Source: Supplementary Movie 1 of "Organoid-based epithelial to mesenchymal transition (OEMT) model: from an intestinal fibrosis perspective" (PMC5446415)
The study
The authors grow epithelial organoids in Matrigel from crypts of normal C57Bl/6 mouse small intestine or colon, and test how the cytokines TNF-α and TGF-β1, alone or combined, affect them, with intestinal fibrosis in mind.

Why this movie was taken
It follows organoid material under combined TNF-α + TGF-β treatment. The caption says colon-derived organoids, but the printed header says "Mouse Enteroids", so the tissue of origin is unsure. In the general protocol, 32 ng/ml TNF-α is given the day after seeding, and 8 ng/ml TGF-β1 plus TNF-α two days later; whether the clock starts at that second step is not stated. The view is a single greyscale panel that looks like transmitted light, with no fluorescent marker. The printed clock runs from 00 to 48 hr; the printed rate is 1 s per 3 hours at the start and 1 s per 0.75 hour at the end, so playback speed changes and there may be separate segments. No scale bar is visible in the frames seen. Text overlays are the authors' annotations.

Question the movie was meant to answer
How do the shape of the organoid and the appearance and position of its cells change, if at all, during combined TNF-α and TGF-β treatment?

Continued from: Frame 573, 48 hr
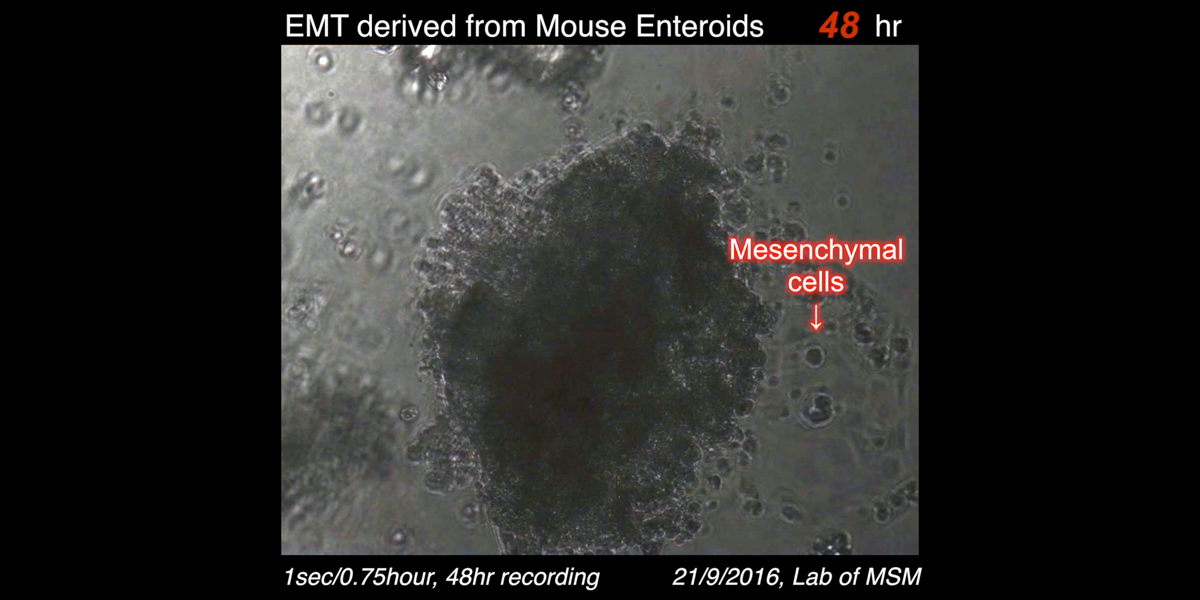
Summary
An intestinal organoid is a closed, polarised epithelium whose junctions hold in fluid and shed cells while actomyosin and matrix adhesion set its shape. At 00 hr this one had a thick body and long, smooth-edged buds. By 14 hr the buds had become short, broad lobes with columnar rims, and between 14 and 16 hr the body rounded and widened by about a fifth. Rounded material leaked out at 15 hr. At 16 hr the wall ruptured within one image step of about 12 minutes, expelling a fan of cells and fragments, probably luminal contents plus some torn wall. The remaining epithelium deflated and compacted until 19 hr, and inner spaces disappeared from view. From 21-25 hr the lower lobe loosened and spread. By 32 hr connected tissue was advancing at the wound while the opposite lobes retracted with smooth borders. The expelled cells shifted together, alongside the wound to 32 hr, inward to about 41 hr, then outward. Beading and shedding spread around the edge (39-46 hr), leaving a dense core inside a ragged fringe at 48 hr. Weakened junctions, TNF-α-driven death and continuing contraction probably combined, but none was measured.

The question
The movie answers this partly. It clearly shows the shape changing: a budded organoid (00 hr) ruptures (16 hr), splits into spreading and retracting sides (32 hr), and becomes a compact mass with a shedding edge (41-48 hr). Cell position and appearance also change: rounded cells or fragments lie outside the wall from 15-16 hr, and smooth columnar borders become beaded and then granular. It does not establish EMT. Many cells labelled "mesenchymal" at 48 hr are round, lie in the area reached by the expelled material, move with their neighbours, and show no clear protrusions or crawling. Partial EMT remains possible. Without untreated or single-cytokine controls in this movie, the changes cannot be assigned to the cytokines.

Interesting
1. The body kept inflating until it burst, then deflated. Luminal pressure may have burst a weakened wall (moderately confident). In mouse small-intestinal organoids, a cytokine mix with TNF-α enlarged the lumen partly through chloride secretion, while untreated lumens stayed stable (PMC12920202). TNF-α at 10-40 ng/ml increased luminal apoptotic cells (PMC10014157). Test by blocking NKCC1- or CFTR-driven secretion or inhibiting myosin, imaging a luminal dye, and comparing burst rates with and without each cytokine.

2. The organoid and its surroundings moved as a mechanical unit. Gel near the intact side was drawn in more than distant gel (19-25 hr), but later that side retracted while the gel barely followed (25-32 hr), and the expelled cells were swept along in smooth fields. Traction on matrix probably carried cells passively, although the torn tissue itself may also migrate (moderate confidence for carriage, low for migration). Test with gel-embedded beads, membrane and nuclear reporters, and integrin or ROCK inhibition.

3. The smooth lobes far from the wound lost their borders late (mostly 41-48 hr), becoming clusters of round bodies while the core kept contracting. This suggests delayed extrusion or death rather than migration (moderately confident; focus also shifted). Test with live caspase-3 and E-cadherin reporters, caspase inhibition, and epithelial lineage tracing with vimentin staining to identify the cells outside.

